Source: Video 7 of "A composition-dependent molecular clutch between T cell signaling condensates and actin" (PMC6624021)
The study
The authors combine purified proteins on supported lipid bilayers with live Jurkat T cells (human T cell line) to ask how condensates organised around the membrane adaptor protein LAT interact with actin, and whether their composition matters. In cells, they compare the signal of LAT with that of a partner protein in the same condensates.

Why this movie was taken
It is the live-cell example for the partner Grb2, an adaptor that binds phosphorylated LAT. A Jurkat cell expressing LAT-mCitrine (green) and Grb2-mCherry (magenta) sits on a fluid bilayer coated with ICAM-1 and OKT3 (antibody against the T cell receptor complex), which activates it and mimics the immunological synapse. No drug is used. TIRF microscopy shows only the contact with the bilayer. Single merged panel; overlap of the two colours looks white. One image every 5 s; printed clock 0 to 180 s; field about 22 µm; scale bar 5 µm. The file contains repeated frames, so use the clock for timing.

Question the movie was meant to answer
Where are LAT and Grb2 at the contact over time, and how does the Grb2 signal in LAT condensates compare with the LAT signal?

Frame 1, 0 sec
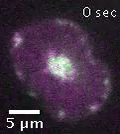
The Jurkat cell is already well into building a synapse when the clock starts: its contact has spread to roughly 19 by 14 µm, with LAT and Grb2 in small clusters along the rim and in a dense patch about 4 µm wide near the middle.

From other work, OKT3 engages the TCR complex, Lck phosphorylates its chains and activates ZAP-70, and ZAP-70 phosphorylates tyrosines on LAT (PMC5964120), where Grb2 docks by its SH2 domain. Its SH3 domains hold SOS, which bridges LAT molecules into clusters (PMC4378308). These typically form near the edge, where actin polymerises, and are carried inward by retrograde actin flow and then actomyosin arcs. ICAM-1 binds LFA-1 and supports adhesion.

Here the rim clusters carry both proteins, as expected if their LAT is phosphorylated and recruiting Grb2. Grb2 also spreads diffusely between clusters, probably as a largely cytosolic pool close to the membrane. The central patch overlaps too, but parts of it are relatively LAT-rich. This may mean Grb2 has left older condensates, or that LAT-bearing vesicles lie beneath the centre; one merged image, with its display scaling, cannot decide. The movie can test whether rim clusters move inward and keep Grb2 in proportion to LAT as they go.

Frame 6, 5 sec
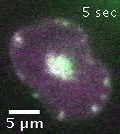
The LAT–Grb2 condensates are holding at the rim while their material becomes more concentrated: along the edge nearest the cell's lower bulge, diffuse patches now read as separate compact spots, and most still carry both proteins. This could be LAT and Grb2 joining or coalescing within clusters, although a small change in focus or membrane height would sharpen them too. None has clearly moved inward. In other work, actin carries such clusters at tens of nanometres per second, up to roughly 0.1 µm/s, so 5 s should give only a few tenths of a micrometre, near the limit here; no displacement does not mean no flow.

The central patch stays in place and looks richer in LAT, but the LAT-channel signal also rises outside the cell, so that shift, and the paler Grb2 haze, cannot be read as LAT arriving or Grb2 leaving. Only comparison against local background could show a changed ratio.

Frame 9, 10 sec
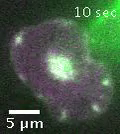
A second LAT-mCitrine-expressing cell is probably arriving beside this one. Broad, nearly structureless LAT signal with little visible Grb2 now fills the space up to the synapse's upper-right edge. Lacking rim or clusters, it looks more like a cell hovering or just settling than one signalling at the bilayer, though stray fluorescence from above could look the same. It likely also explains the rising LAT background at 5 s, and it makes the nearby rim and central patch unreliable for judging LAT against Grb2.

Away from that glow, the rim condensates are not yet being carried inward. One small cluster on the lower-left margin moves about 0.7 µm and the bottom one about 0.4 µm, but mostly along the edge, while the upper-left and far-right ones hardly move, so drift of the whole field is unlikely. The margin beside them does not retract. Sideways movement of edge actin, or a local change in the shape of the rim, could slide clusters in this way. They still carry both proteins, so no selective loss of Grb2 is evident.

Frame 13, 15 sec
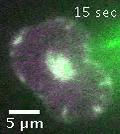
The neighbouring cell is probably drifting past rather than settling. Its LAT-mCitrine glow has left the space above the synapse and peaks about 6 µm further down the right flank. That is at least 1 µm/s, much faster than T cells typically crawl, so a loosely held or floating cell fits better than one building its own contact. Moving out-of-focus light remains possible.

In the observed cell, rim condensates are changing shape. The upper-left one has stretched from a compact spot into a streak along the margin, and the right-hand one has spread inward. Fusion with newly formed neighbours or shear by edge actin could do this. The bottom condensate stretches along the cell's radius: its inner end brightens while its outer end dims, but its middle moves inward by only about 0.2 µm, so actin may be pulling on it without yet carrying it off. The lower-left clusters show no inward movement either, so steady flow is unproven.

LAT and Grb2 still coincide in these clusters, including the stretched one far from the glow. The central patch is essentially unchanged.

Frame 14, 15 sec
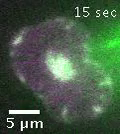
The synapse has not been sampled again here: the clock still reads 15 s, and the rim condensates, central patch and even the fine grain of the Grb2 haze are identical, so this is a repeat of the same image. The stillness is therefore not evidence that LAT–Grb2 condensates have paused, that actin flow has stopped, or that Grb2 is stably bound. The neighbouring cell's apparent halt means nothing either. Whether the bottom condensate keeps moving inward, and whether the stretched upper-left one rounds up again or breaks apart, has to wait for the next true time point.

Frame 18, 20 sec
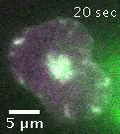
The upper-left condensate is drawing its material together: the streak seen at 15 s has shortened into a compact, bright rod that now points partly into the cell, and it still carries both LAT and Grb2. Fluid condensates tend to round up when stretched, so this probably reflects relaxation, perhaps with actin pulling one end inward; partial loss of the tail would look similar. The bottom condensate lengthens further along the cell's radius without advancing as a whole, as if its inner end is pulled while its outer end stays anchored.

At the upper right, the margin becomes smooth and lies up to about 0.8 µm further out, probably local actin-driven spreading, although the departing glow may simply have uncovered it.

The neighbouring cell's LAT glow has slid several micrometres further down the right flank, strengthening the drifting-cell reading. It now makes the lower-right condensates look LAT-rich. The central patch keeps its LAT-rich side as the nearby glow fades, so that bias is not solely due to the neighbour.

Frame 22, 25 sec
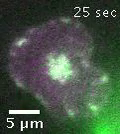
Actin flow is probably drawing several LAT–Grb2 condensates inward: the upper-left one has moved about 0.4 µm, and the right and lower-right ones about 0.5 µm, all broadly toward the centre. Because opposite sides converge, field drift cannot explain this. Speeds near 0.1 µm/s fit retrograde flow, although part of the margin beside the upper-left condensate also pulls in by about 0.4 µm, and edge retraction or the fading glow could contribute on the right, so transport past the membrane edge is not yet shown. The right condensate has also become compact with a faint inward tail, suggesting its material is being gathered or partly lost.

The rest of the rim behaves differently. The bottom condensate has lost its inner portion, leaving a compact spot nearer the edge, while LAT–Grb2 signal strengthens at the top and along the lower-left margin, probably through new clustering. Transport is thus local rather than synchronous.

The neighbour's LAT glow has moved below the cell, still consistent with drifting. Although its contribution has fallen beside the centre, the central patch stays LAT-rich on its right, so that bias probably belongs to this cell. The moving upper-left condensate retains visible Grb2.

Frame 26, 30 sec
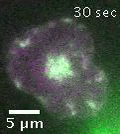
Actin flow now looks the better explanation for inward transport, because condensates advance while the membrane outside them does not retreat. The upper-left LAT–Grb2 condensate moves about another 0.5 µm inward, trailing fainter material, while the margin outside it holds and the left margin spreads outward by up to about 0.3 µm. Polymerisation at the edge could drive both the spreading and the rearward flow, though actin itself is unlabelled. On the right, the condensate shifts about 0.7 µm inward and the lower-right one about 0.5 µm, with dim cell contact still outside them; the receding glow may exaggerate these shifts.

As the neighbour's LAT light leaves, both right-hand condensates show clear Grb2, so their earlier LAT-rich appearance was largely borrowed signal. Material again extends inward from the bottom condensate, so the inner portion I called lost at 25 s may only have dimmed or lifted from the bilayer; new clustering is also possible. The central patch remains in place and LAT-rich, except for some Grb2-rich signal at its left border.

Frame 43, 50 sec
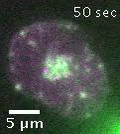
Steady inward transport is now convincing for one condensate. The lower-right LAT–Grb2 condensate travels about 2 µm almost straight toward the central patch in 20 s, near 0.1 µm/s, and rounds up on the way. That speed fits actin flow in Jurkat synapses, about 0.09 µm/s on average (PMC2912367). The upper-left condensate advances about 1.2 µm more slowly and dims, while a new bright cluster appears on the rim behind it, by fresh nucleation or from its trailing material. Both travellers still look pale from overlapping LAT and Grb2, so neither has shed Grb2 wholesale.

The central patch behaves differently. Grb2 in its core keeps falling, to about a fifth below its starting level, while the Grb2 haze holds and LAT stays near the top of its display range. This suggests that some Grb2 leaves older central material, although a clipped LAT signal could hide a matching fall. A more distinct Grb2-rich spot remains at its left border.

Transport stays local: the lower-left condensate brightens and rounds but stays at the rim, and the bottom one stretches radially, then fades. On the right, the notch in the margin fills outward as the condensate there stretches and gives way to smaller spots. The neighbour's glow has largely stopped moving, so it may be settling after all.

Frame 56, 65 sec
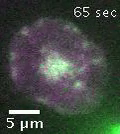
Actin flow is now probably delivering material to the centre from more than one side. The upper-left LAT–Grb2 condensate travels about 2 µm in 15 s, picking up speed while becoming fainter and broader, and reaches the central patch's border, where it looks about to merge. The lower-right one also covers nearly 2 µm in near-equal steps of about 0.7 µm per 5 s. It stays compact, so transport need not break a condensate up. It still looks pale at 60 s; its more LAT-rich look at 65 s is too brief to call Grb2 loss.

The lower-left condensate does not advance inward. It dims and lengthens as it slides up the left margin, about 1 µm by 60 s, and at 65 s a faint LAT–Grb2 cluster lies another 1 µm along the edge. This may be the same material, spread by sideways actin or by the cell rounding up there, although dispersal and a separate weak cluster would look similar. Meanwhile the top margin spreads about 0.5 µm outward.

The patch tapers toward weak spots on its right, perhaps incoming material. Its Grb2-rich left spot, still visible at 55 s, is no longer distinct, so it was transient, through mixing or dispersal.

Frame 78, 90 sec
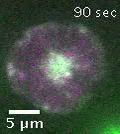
Both travelling LAT–Grb2 condensates have now reached the central patch, as inward flow predicts. The upper-left one merges into its border by about 75–80 s. The lower-right one keeps nearly 0.1–0.2 µm/s until it arrives around 75 s, then slows and nestles into the patch edge as a distinct bright spot at 90 s. Slowing there fits the known weakening of centripetal actin flow near the synapse centre (PMC2912367), or resistance from the material already packed there.

That condensate again shows both proteins beside the LAT-rich core, so its LAT-rich look at 65 s was not lasting Grb2 loss, and it carries Grb2 all the way in. Any change in its proportion would have to happen after arrival. The core's LAT-rich look now is weaker evidence, because LAT-channel background has risen around the cell.

Clusters brighten on the left rim as that margin pushes out about 0.5 µm. They may be newly nucleated, but a LAT–Grb2 spot has sat there since about 70 s, so they may also have grown from material that slid up from the lower-left condensate. The top margin retracts meanwhile. A Grb2-rich spot just inside the left rim appears only at 90 s.

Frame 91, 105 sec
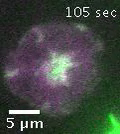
The neighbouring cell is probably touching down after all. Its diffuse LAT glow gives way to a compact bright spot at 100 s and a sharp, pointed projection at 105 s, as expected when membrane enters the thin TIRF layer. My drifting-cell reading at 15 s therefore probably covered only its approach. Little Grb2 shows there, so recruitment may not have begun, or this cell may express little Grb2-mCherry.

In the observed synapse, the lower-right condensate is still distinct at 95 s, then blends into the central patch, probably by fusion or close packing. The patch's border stays pale with both proteins while its core stays LAT-rich, even though LAT background has fallen. This makes borrowed light a poorer explanation and fits Grb2 loss after arrival, or LAT vesicles beneath.

At the left rim, the new condensate stretches radially to about 2 µm, possibly as actin starts pulling it inward. It looks more LAT-rich at 105 s, but only briefly so far. The Grb2-rich spot inside it was transient.

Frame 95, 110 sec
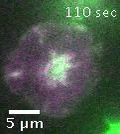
Actin flow has probably now caught the left-rim LAT–Grb2 condensate. Its bright part lies about 0.7 µm further in than at 105 s, while the dim margin outside it stays put, so edge retraction cannot explain the shift. That is about 0.14 µm/s, similar to the earlier travellers, though one interval cannot establish sustained transport. The condensate has also shortened and looks white, so its LAT-rich appearance at 105 s did not reflect lasting Grb2 loss; Grb2 is present as it leaves the rim.

A new diffuse LAT-mCitrine glow appears beyond the top margin, probably another cell approaching from above. It makes the top and right rim clusters look LAT-rich, so their ratio cannot be judged. The neighbour at the lower right replaces its pointed projection with a broader, blunt bright edge, consistent with continuing membrane contact.

The central patch keeps its LAT-rich core, with small Grb2-rich areas at its left and upper-right borders; similar spots have proved transient.

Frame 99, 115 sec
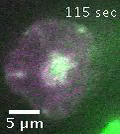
Actin flow probably continues to draw the left-rim LAT–Grb2 condensate inward. Its bright part gains roughly another 0.4 µm, near 0.1 µm/s, while the left margin stays put, so the movement at 110 s was more than a one-interval shift. The condensate dims and trails faint material toward the rim, as if being stretched by uneven pulling, but it still carries both proteins.

The LAT glow above the synapse is gone and a diffuse one now lies along its right flank. This is too fast for crawling, so a floating cell passing by fits better than one about to settle. The upper-right condensate has rounded up and stays LAT-rich after the glow above it left, but the right-hand haze still prevents a fair ratio. That haze also makes the apparent loss of contact on the right uncertain.

The lower-right neighbour's edge becomes a smooth, wider dome, consistent with spreading. The central patch keeps its LAT-rich core, while its Grb2-rich border areas weaken, so they too look transient.

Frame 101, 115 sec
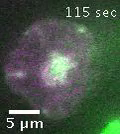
The synapse has not been sampled again: the clock still reads 115 s, and the left-rim LAT-Grb2 condensate, the central patch and the grain of the Grb2 haze are all the same, so this is a repeated image. The stillness says nothing about whether actin flow has paused, whether the condensate has stopped partway, or whether the passing LAT glow and the neighbour at the lower right have come to rest.

One earlier reading needs softening: a narrow Grb2-rich strip is still visible along the left border of the central patch, with a small spot at its lower border, so calling these areas transient at 115 s was premature. They sit directly against the LAT-rich core, so Grb2 and LAT are unevenly distributed within the patch, although noise and display scaling could exaggerate such small features. Whether the strip persists, and whether the left-rim condensate reaches it with its Grb2, depends on the next true time point.

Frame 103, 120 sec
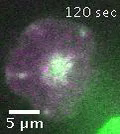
Actin flow probably keeps carrying the left-rim LAT–Grb2 condensate inward: its bright part advances about another 0.5 µm, again near 0.1 µm/s, so transport now holds over three intervals. The condensate also tightens into a compact spot, with a dimmer gap separating it from faint material left at the rim. It has probably detached from its tail and rounded up, and it still looks white, so Grb2 travels with it.

As the LAT glow leaves the upper right flank, the upper-right condensate turns paler, so most of its LAT-rich look was borrowed light. It shifts about 0.5 µm, largely along the margin, which is not clear inward transport. Cell contact reappears on the upper right too, so the loss there was only apparent.

The central patch keeps its LAT-rich core, while the Grb2-rich strip on its left gathers into a distinct spot and the lower one fades. The neighbour's edge advances roughly 1 µm, consistent with continued spreading.

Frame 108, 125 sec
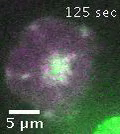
Actin flow probably still carries the left-rim LAT–Grb2 condensate inward: it gains another 0.5 µm or so, near 0.1 µm/s for a fourth interval, and still carries both proteins, so it has not visibly shed Grb2. It stretches slightly along its path, consistent with pulling. Behind it, a compact LAT–Grb2 spot stands out at the rim as the gap between them widens; it is hardly brighter than before, so it is probably the left-behind tail gathering up, with new nucleation also possible. The upper-right condensate stays at the margin, so transport remains local.

As the passing LAT glow slides down the right flank, Grb2 haze becomes clear again to the right of the centre. The central patch's right side dims, perhaps partly because borrowed light has left, but its core stays LAT-rich, so that bias probably belongs to this cell. Its left Grb2-rich spot weakens, while a pale, Grb2-rich extension at its upper right becomes more distinct: Grb2 persists at the border, but its arrangement shifts.

The neighbour's edge advances slightly further toward this cell, though the glow passing in front of it makes the amount uncertain.

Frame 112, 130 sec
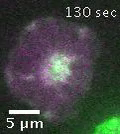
Actin flow probably still carries the left-rim LAT–Grb2 condensate inward: its bright part gains about 0.7 µm, near 0.14 µm/s, for a fifth interval. It dims and trails faint material behind it, much like the earlier upper-left traveller as it neared the centre, so some of its molecules may be dispersing, or the membrane may be lifting. Both proteins remain visible in it. The spot behind it at the rim weakens and spreads along the margin instead of following, so it has not yet been caught by flow.

The passing LAT glow has largely left, and Grb2 haze and a clear margin reappear at the lower right, so that contact had been masked, not lost. The upper-right condensate now looks pale with evident Grb2, confirming that its LAT-rich look was borrowed light. The central core, in contrast, stays LAT-rich against this darker background, beside a broader Grb2-rich zone on its left. This strengthens the case for a real centre-to-border difference, though not its cause.

The neighbour's edge no longer advances and lies up to about 0.5 µm back from its last position, so its spreading has paused, although losing the glow in front of it exaggerates the retreat.

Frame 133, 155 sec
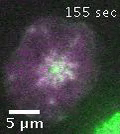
Actin flow has probably delivered the left-rim condensate: it still shows both LAT and Grb2 as it reaches the lower-left border of the central patch by about 140 s, where it can no longer be told apart. Inward transport now involves more of the rim. A second bottom LAT–Grb2 condensate, distinct from the one that faded by about 50 s, lingers at the edge until about 135 s. It then moves inward at about 0.1 µm/s, ending roughly 2 µm from where it began as a compact spot that still holds Grb2, while faint contact persists outside it. The upper-right condensate also leaves the margin, stretching into a dim radial streak about 2 µm further in, so the sideways shift I saw at 120 s was not its lasting behaviour.

The patch itself reorganises. Its LAT-rich core narrows from about 2.5 to 1.6 µm, mostly by 145 s, within a ragged border of LAT–Grb2 material. LAT in the patch falls by roughly a tenth while Grb2 there holds, and the faint LAT outside the patch does not fall, so uniform bleaching is a poor explanation. LAT is probably dispersing or being internalised at the centre, rather than compacting, while condensates that arrive with Grb2 stay at the border. The neighbour's edge dips back, then re-extends to about where it was.

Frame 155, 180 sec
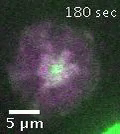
Actin flow has probably delivered another condensate: the upper-right LAT–Grb2 streak moves about 2.5 µm inward at roughly 0.1 µm/s, shortens, and becomes a pale arm of the central patch with evident Grb2. The bottom spot turns diffuse by 160 s, and weak signal nearer the centre suggests it also moved inward, although dispersal or membrane lifting is possible.

The rim is now nearly bare of compact clusters, so new nucleation has probably slowed, though blur or bleaching could hide small ones. On the right, a thin, faint rim carrying both LAT and some Grb2 stands apart from the Grb2 haze by a dimmer gap, perhaps a ruffle or a flat, cytosol-poor lamella with membrane-bound protein at its edge.

The LAT-rich core stays about 2 µm wide, so its shrinkage has not continued. The Grb2-bearing border persists around it, so Grb2 accompanies LAT inward while the centre has relatively less, by loss or separate LAT vesicles; the merge cannot say which.

The neighbour's edge withdraws over 1 µm, mostly by 165–170 s, so its spreading was not sustained.

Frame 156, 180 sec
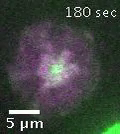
The synapse has not been sampled again here: the clock still reads 180 s and the LAT-rich core, its Grb2-bearing border and the neighbour's edge are identical. The stillness therefore does not show that actin flow has stopped or that the central patch has become stable.

As this is the last recorded state, the evidence is that LAT–Grb2 condensates were carried from the rim to the patch at roughly 0.1 µm/s, probably by actin flow, with Grb2 still visible on arrival. No tracked condensate lost Grb2 for good on the way, so Grb2 probably stays bound to phosphorylated LAT during transport, although the merge cannot prove a constant ratio.

The core was already partly LAT-rich at 0 s, and its Grb2 fell by about a fifth over the first 50 s while LAT stayed near the top of its display range. That gives some support to Grb2 leaving older central material, but no arriving condensate was seen turning into LAT-rich core. LAT vesicles beneath the centre, which other work finds gathering after early cluster formation (PMC5964120), remain at least as plausible.

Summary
The Jurkat cell forms LAT–Grb2 condensates at the rim of its synapse and carries many of them to a central patch already present at 0 s. From other work, TCR engagement leads to LAT phosphorylation, Grb2 docks on it and SOS crosslinks it (PMC4378308), while actin flow moves receptor clusters inward (PMC2912367); phosphorylation and actin are not labelled here.

Condensates sharpen and change shape at the rim until about 20 s. The upper-left and lower-right ones then move inward near 0.1 µm/s, reaching the patch by about 75–80 s. Meanwhile Grb2 in the patch's core falls by about a fifth by 50 s. A left-rim condensate, perhaps fed by material sliding up from the lower left, brightens by 90 s, sets off at 105–110 s and arrives by about 140 s. A late bottom condensate moves in from about 135 s, and the upper-right one becomes an arm of the patch by 180 s. The original bottom condensate stretches and fades by about 50 s. The patch's LAT-rich core shrinks by about 145 s inside a border carrying both proteins, and few compact rim clusters remain at 180 s. A neighbouring cell touches down around 100–105 s, and its edge withdraws by 165–170 s.

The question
The movie answers this partly. It clearly shows where both proteins are: together in rim clusters, in condensates moving inward (upper-left and lower-right at 25–75 s, left-rim at 105–140 s) and in the central patch. Above local background, the displayed Grb2 signal stays at about 0.75–1 times LAT in these travellers, with no lasting fall; brief LAT-rich looks, as at 65–70 and 105 s, did not last. So Grb2 generally accompanies LAT to the patch, unlike the study's matching movie of Nck, where condensates lose visible partner signal on the way. The core is relatively LAT-rich, most clearly at 130–180 s, with Grb2 at its border. Because LAT there reaches the top of the display range before about 130 s and the neighbour's light shifts, the size of that bias, and a strictly constant ratio, need unscaled separate channels from several cells.

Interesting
1. The LAT-rich core narrows between 130 and 145 s while its Grb2-bearing border persists. LAT falls there but not in the faint signal outside the patch, so it may be dispersing or being internalised, or vesicles beneath may be leaving. I am fairly confident of the pattern, not the cause. Two-colour TIRF with epifluorescence, a vesicle marker and blocked endocytosis would test it.

2. Rim condensates have different fates: the original bottom one fades by about 50 s, a later one there waits until about 135 s and then moves in, and the lower-left one slides along the margin from 50 s while dimming. Their coupling to actin may differ, or flow may be local. I am confident of the differences, less so of the cause. Tracking condensates with labelled actin, with and without actin or myosin inhibitors, would separate these.

3. Grb2 in the core falls over the first 50 s while its haze holds, and small Grb2-rich spots appear against the patch's left border (50 and 120 s) and inside the left rim (90 s). Grb2 may leave older, dephosphorylated LAT and bind other phosphorylated partners. I am moderately confident of the fall and unsure of the spots, which noise and display scaling could produce. Raw channels, a phospho-LAT probe and a Grb2 SH2 mutant would test it.

